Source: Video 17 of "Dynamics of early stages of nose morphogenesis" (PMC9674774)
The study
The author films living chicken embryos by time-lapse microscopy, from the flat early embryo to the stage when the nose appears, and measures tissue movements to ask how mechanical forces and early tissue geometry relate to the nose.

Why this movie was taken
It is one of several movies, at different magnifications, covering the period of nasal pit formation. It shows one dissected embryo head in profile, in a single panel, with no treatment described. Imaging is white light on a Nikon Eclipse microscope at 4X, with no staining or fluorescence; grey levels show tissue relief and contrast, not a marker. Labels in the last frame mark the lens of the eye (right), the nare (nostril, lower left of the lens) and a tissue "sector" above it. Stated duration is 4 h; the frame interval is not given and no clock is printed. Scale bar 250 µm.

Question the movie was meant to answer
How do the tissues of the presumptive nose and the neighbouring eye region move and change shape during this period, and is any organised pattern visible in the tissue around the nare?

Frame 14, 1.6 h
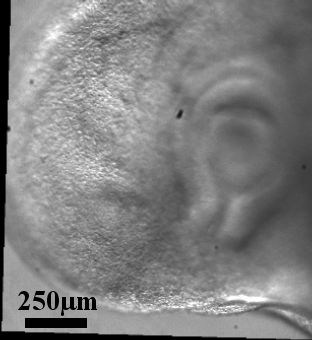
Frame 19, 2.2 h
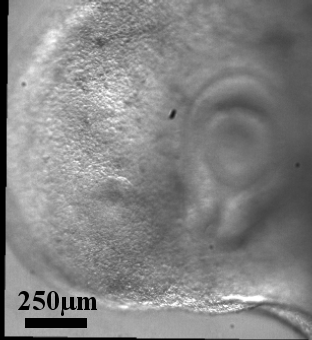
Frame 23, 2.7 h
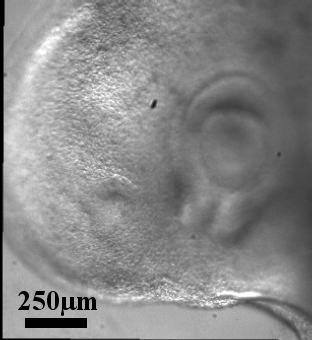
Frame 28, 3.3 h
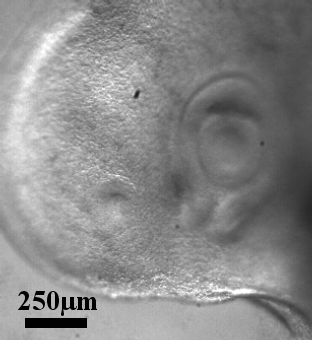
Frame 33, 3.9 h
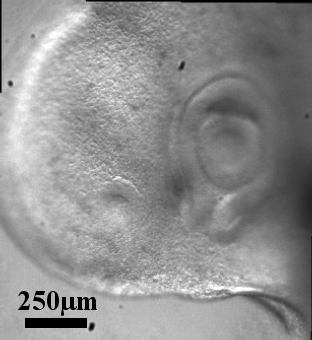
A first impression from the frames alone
A pulse of whole-head movement coincides with the fastest ectodermal contraction. From about 1.0 to 2.1 h the specks hardly move relative to the aligned head. From about 2.2 h two widely separated specks move together toward the front of the head, fastest near 2.4 to 2.7 h and then slowing. The displacement is roughly 100 to 150 µm by 3.3 h. In the same window the pit sharpens and the sheet contracts fastest. Inference: a mechanical event such as release or retraction of an attached membrane, head flexure or roll may accompany or cause part of the contraction. Alternatively, tissue contraction may move the head. Slow stage drift could also give the speck motion, but its timing would then be a coincidence.

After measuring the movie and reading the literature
Embryo head retreats as its surface shrinks fastest
In one filmed chick embryo (1 event; no clean repeat in 4 other movies) the head slid backward in the camera view just as its surface shrank fastest, but it had moved twice as fast earlier with much less shrinking, so the two are not tied together by any fixed rule and the cause is unknown.

What is missing comes first: there is no stage log, clock, pinned head or pressure measurement, and the pulse appears in 1 embryo and in 0 of 4 other movies, only one of which allowed a speck-based test. Cause is therefore untested.

The embryo lies in saline without its amnion, head propped on a plastic thread and body attached. Its head can move, and the published frames were aligned. Dark specks let some of that motion be recovered. They form one rigid set that turns with the frame border and jumps as a block at 8→9, 29→30 and 33→34 while the tissue stays continuous. They are probably dust in the optics, though they drift against the visible border, so the camera frame is inferred. Specks moving frontward then mean the head moving backward.

The reported pulse is there. Speck speed rises from about 1-2 to 7.9 px per frame and falls again, 167 µm net over frames 19-28. Nasal area loss rises from a mean of 0.66% per frame to 2.2% and returns to about 0.6%. Speed and whole-field shrinkage peak in the same interval.

Several measurements speak against a simple link. In the first 50 minutes the head moved twice as fast and rotated, with less contraction; slow drift continued when contraction had nearly stopped; over the whole movie throat speed and nasal strain are uncorrelated, r=0.05. The specks also moved 56 µm in the supposedly quiet period.

The shrinkage covers all three regions measured, forebrain most, and is nearly equal in both directions there. The front moves faster than the throat, as though drawn toward a point behind and below the field, but that point is unstable outside intervals 20-25 and the gradient accounts for only about 37% of peak forebrain speed. Video 15's head visibly shrinks and wrinkles; Video 18's nasal side shows no net shrinkage.

The best account, at about 45%, is one shrinkage episode in which the free front retreats toward its attachment. A coincident dish or stage shift, about 33%, is nearly as good. Active contraction and loss of brain-fluid pressure are not distinguished; imposed pressure loss does collapse the chick brain (PMC7618325).

The paper reports the contraction in 10 embryos and uses this movie in Fig 7B as a still; Fig 9 works in the eye's frame, and the passages read report no head motion. What remains new is a single co-timed event of modest interest.

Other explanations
1. Dish, embryo or stage shift coinciding with contraction (about 33%). For: large motion in intervals 1-7 and drift in 30-32 without matching strain, re-centring jumps, most of the pulse is uniform translation, no repeat. Against: zero-lag peak and gradual rise and fall; a single coincidence cannot be excluded.
2. External event (membrane release, flexure, roll) causing contraction (about 12%). For: a dark body enters at the right edge and the membrane line at lower right bends. Against: in-plane rotation near zero in intervals 20-22; roll alone cannot give near-isotropic shrinkage; no tear seen; faster early motion came with less strain.
3. Missing frames or a longer interval raising both measures (about 6%). Against: y motion changes sign, rotation does not rise, change is gradual. Untestable without a clock.
4. Focus or magnification change (about 4%). For: lens-area edge strength fell from 2.5 to 1.7 over frames 1-17, so focus did change, mostly before the pulse. Against: regions differ in strain; ectoderm texture stays 9.6-10.7 in frames 19-28.

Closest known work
PMC9674774 (opened; source): same contraction and its link with pit formation. Left as new: the co-timed whole-head motion, and strain in this movie extending to forebrain and eye, in one embryo.
PMC7618325 (opened by passages): nearest independent paper; lowering lumen pressure in the chick neural tube deflates and collapses the brain (HH16 example). Same: possible global shrinkage. Differs: imposed, minutes, no nasal pit or head translation; no pressure was measured here.
PMC4784948 and PMC10903447 (abstract openings only, not opened): canopy contraction in ectodermal placodes; review of lumen pressure. Four searches gave no report linking head translation to nasal contraction; this is a limited search.

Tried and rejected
Independent floating debris: rejected (one rigid set). Specks strictly fixed to the visible border: failed. Roll as sole source of strain: rejected by near-isotropic forebrain strain at the peak; a contribution is possible. Tracking error from fast motion: unlikely, since intervals 1-7 have twice the motion and about a third of the nasal strain. Cause by lag: unresolved (lag 0 r=0.77; strain one frame earlier 0.72; one frame later 0.63). A fixed motion-strain relation: failed (r=0.05 over all valid intervals for throat speed and nasal strain; 0.52 for throat x-velocity and whole field). Repeat in other movies: failed or not testable. Video 15 silhouette area fell from 44,873 to 28,565 px, but the threshold mask included a neighbouring body in early frames; after it left, frames 21-55, the fall was about 11%, so the early figure is not a clean head measure.

